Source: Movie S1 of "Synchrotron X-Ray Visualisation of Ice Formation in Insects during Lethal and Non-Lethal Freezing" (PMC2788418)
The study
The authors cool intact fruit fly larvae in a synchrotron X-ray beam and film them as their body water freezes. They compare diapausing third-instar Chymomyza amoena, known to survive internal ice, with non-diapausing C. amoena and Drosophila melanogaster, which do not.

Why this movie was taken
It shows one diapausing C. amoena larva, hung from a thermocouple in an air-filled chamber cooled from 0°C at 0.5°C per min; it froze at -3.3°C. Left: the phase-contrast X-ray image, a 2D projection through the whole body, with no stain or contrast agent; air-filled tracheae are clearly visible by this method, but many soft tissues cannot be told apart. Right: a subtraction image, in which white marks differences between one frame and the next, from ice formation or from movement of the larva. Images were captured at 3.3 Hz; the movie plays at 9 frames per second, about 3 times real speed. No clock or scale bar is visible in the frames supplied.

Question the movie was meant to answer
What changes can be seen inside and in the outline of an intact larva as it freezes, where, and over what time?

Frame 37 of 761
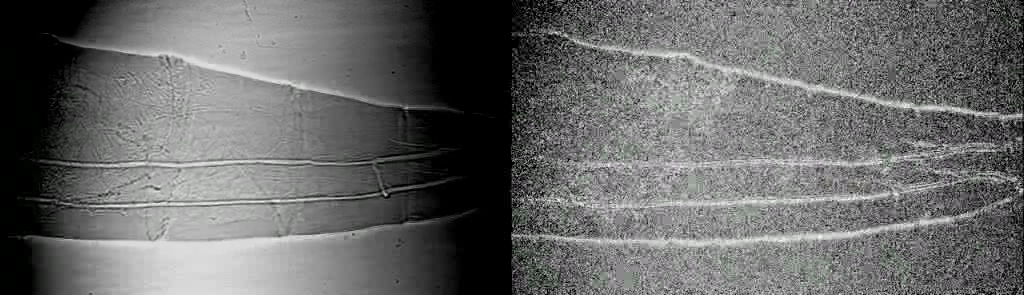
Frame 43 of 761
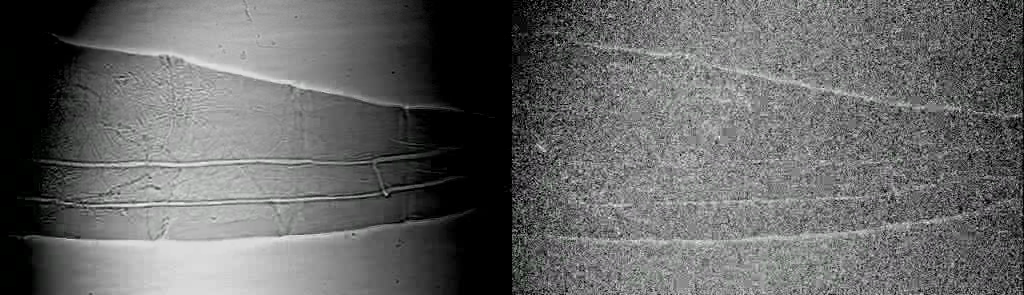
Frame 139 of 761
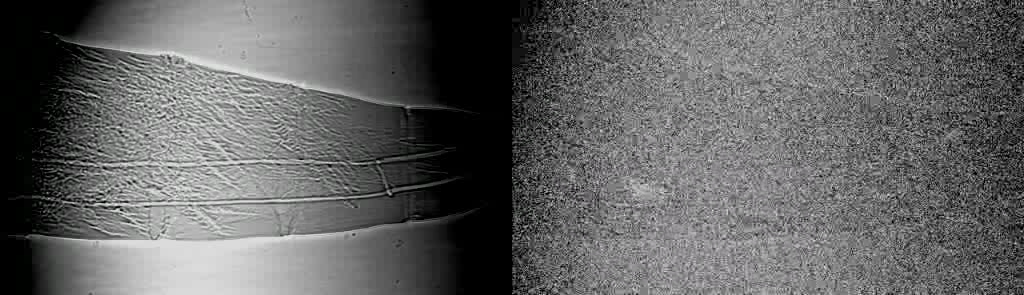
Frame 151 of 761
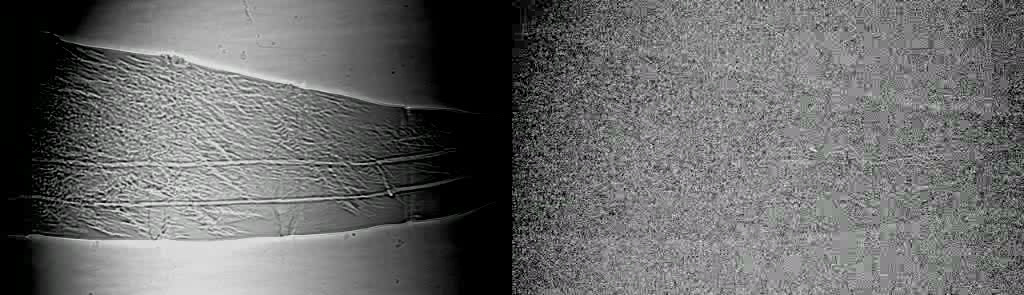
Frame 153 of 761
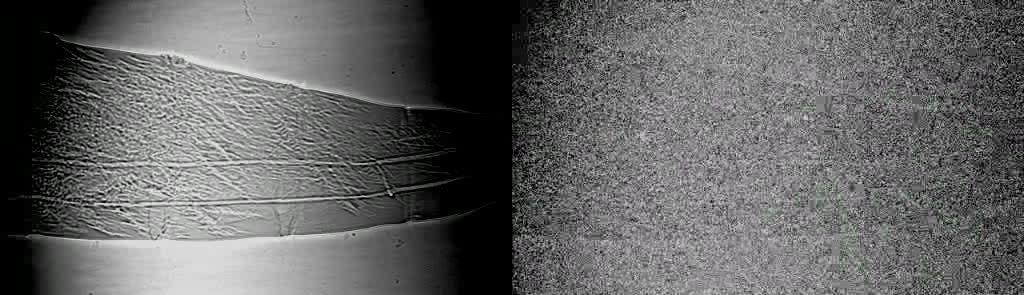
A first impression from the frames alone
Early compact flashes coincide with the dotted tubule-like rows, one of them apparently against the ice grain. In frame 1 a dotted row crosses this region and rises toward the narrow end. The frame 109 flash lies on about the same line and appears to share its slope, while the ice streaks slope the other way. The broad flash in frame 139 falls on the same region. Crystal slip should follow the grain, so this pair suggests a separate compartment, such as a tubule lumen or its cells, freezing after ice had passed through the surrounding hemolymph. The tubule identity is inferred, and two events could coincide by chance.

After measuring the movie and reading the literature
Freezing flashes do not clearly favour dotted strands
In one freezing fly larva a thin patch beside a dotted strand flashed at least twice at the same place and near the strand's slope, but flashes overall (5 of 19, against 4 expected by chance) did not favour such strands, so separate freezing of an organ is not shown.

The claim needs three things: that flashes favour the dotted rows, that their slope follows the rows rather than the ice, and that the rows and flashes share depth in an identified organ. The first two tests came out against it or undecided; the third cannot be run on a 2D projection.

Flashes do not clearly favour the rows. In frames 89-175, 5 of 19 flashes in the wide half touched one, against 3.8 expected (p 0.33). Over the whole movie 26 of 227 did, against 22.8 with shifted rows (p 0.26). Some windows and nulls gave lower values (p 0.011 to 0.09), but they are confounded by where ice had reached or by event clustering, and uncorrected. Nor do slopes follow the rows: counting each site once, 2 of 6 elongated sites beside rows rise rightward, against 4 of 24 elsewhere in the wide half (p 0.34). In Movie S3, with clearer tubule-like tubes, 33 of 289 flashes touched them, against 30.7 (p 0.51).

The individual flashes are real. Frame 109 holds a streak roughly 120 by 23 um rising at 22 degrees. The same streak appeared at frame 95 and more faintly at 155, so it is one site, not two independent cases. Its centre lies 5 px from a row; it meets the row at one end and diverges at the other. It crosses the local ice grain, although just to its left the grain also rises rightward. Body edge and trachea were quiet then, so whole-body movement is not the cause. Frame 139 lies on the row but has no usable direction.

Flashing again at one place is common: 43 of 227 events in S1 and 77 of 289 in S3, above time-shuffled means of 29.8 and 58.8. The shuffle does not allow for freezing that spreads across the body, so this is only modest evidence for stepwise filling. It does mean the repeat needs no special organ.

I favour residual liquid close to the strand freezing in steps, with chance overlap the main rival. Seen: place, repeat and slope at one site in one larva. Untested: cause, depth, compartment and the identity of the dots.

The source paper already reports isolated freezing events in this movie as compartments of uncertain nature, and names one gut as its only distinct compartmentalised case. What is left as new is small: one repeating site beside a dotted row, and counts that do not support an organ.

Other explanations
1. Chance overlap in projection of a hemolymph or fat-body event with the strand: about 30%. For: row contact near the expected number; no orientation excess once sites are merged, 2 of 6 against 4 of 24; neighbouring grain also rises rightward. Against: closeness and similar slope at this one site. 
2. A separate compartment of the strand (tubule lumen, cells or other soft tissue) froze after the hemolymph: about 15%. For: similar slope at 95 and 109, nearness, crossing of the local grain. Against: centre about 19 um to one side, repeats at one site where a single compartment would most simply freeze once, no row excess in 89-175, and no tube excess in S3. 
3. Local mechanical shift or cracking: about 4%. For: the paper says larvae move and tissues are displaced. Against: body edge and lower trunk are quiet at 95 and 109; a purely local slip is not excluded. 
4. Noise or compression artefact: about 1%. Against: 378 positive blobs, 17 negative. The left panel repeats for long runs (173 near-identical steps), so it cannot confirm timing independently. 
Identity of the rows is open: dot spacing 4.5 px, about 17 um with the a check scale (a check printed 14 um with an earlier scale). Tubule concretions, striated muscle and cuticular spinules remain possible.

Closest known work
Nearest is PMC2788418 itself (opened): same movie, same events, same general compartment reading; its Figure 6 gut freezing is the nearest organ-level case. Left as new: only that one site beside a dotted row flashed at least twice, and counts testing the row association, which do not support it. It cites Sinclair & Wharton (Hemideina maori tubule cells dehydrated when frozen in vivo) and survivable intracellular ice in cockroach and gall fly tissue; those originals were not opened. PMC10880108 (opened by passages): Chymomyza costata, mitochondrial damage after extracellular freezing; no imaging of ice entering organs. PMC2586655 (opened by passages): MRI of freezing insect larvae, raises intra- against extracellular water; no tubule freezing in the passages read. Six searches gave no organ-resolved ice flashes in a larva other than the source.

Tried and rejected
Orientation excess beside rows (p 0.002 over the whole body): dropped, since it reaches p 0.07 within the wide half and p 0.34 once repeats of one site are merged. Clustering on rows in 45-175 (p 0.011): dropped, because shifted rows fall on parts not yet frozen; the uniform null gives p 0.09. Whole-movie uniform null (p 0.028): not kept, since events cluster and the shifted-row null gives p 0.26. Left-panel differences to time the flash: the panel is held by compression. Grain-parallel crystal slip at 109: local grain does not match along the streak. S3 tubes as a test of tubule freezing: no excess. A combined script that also covered S2 and S4 printed nothing; the S2 and S4 parts were not rerun. Only odd frames were decoded, so even-frame flashes are missing; frames 85, 379 and 381 were excluded as global jumps. Microtomography and dissected-tubule cryomicroscopy cannot be done here.

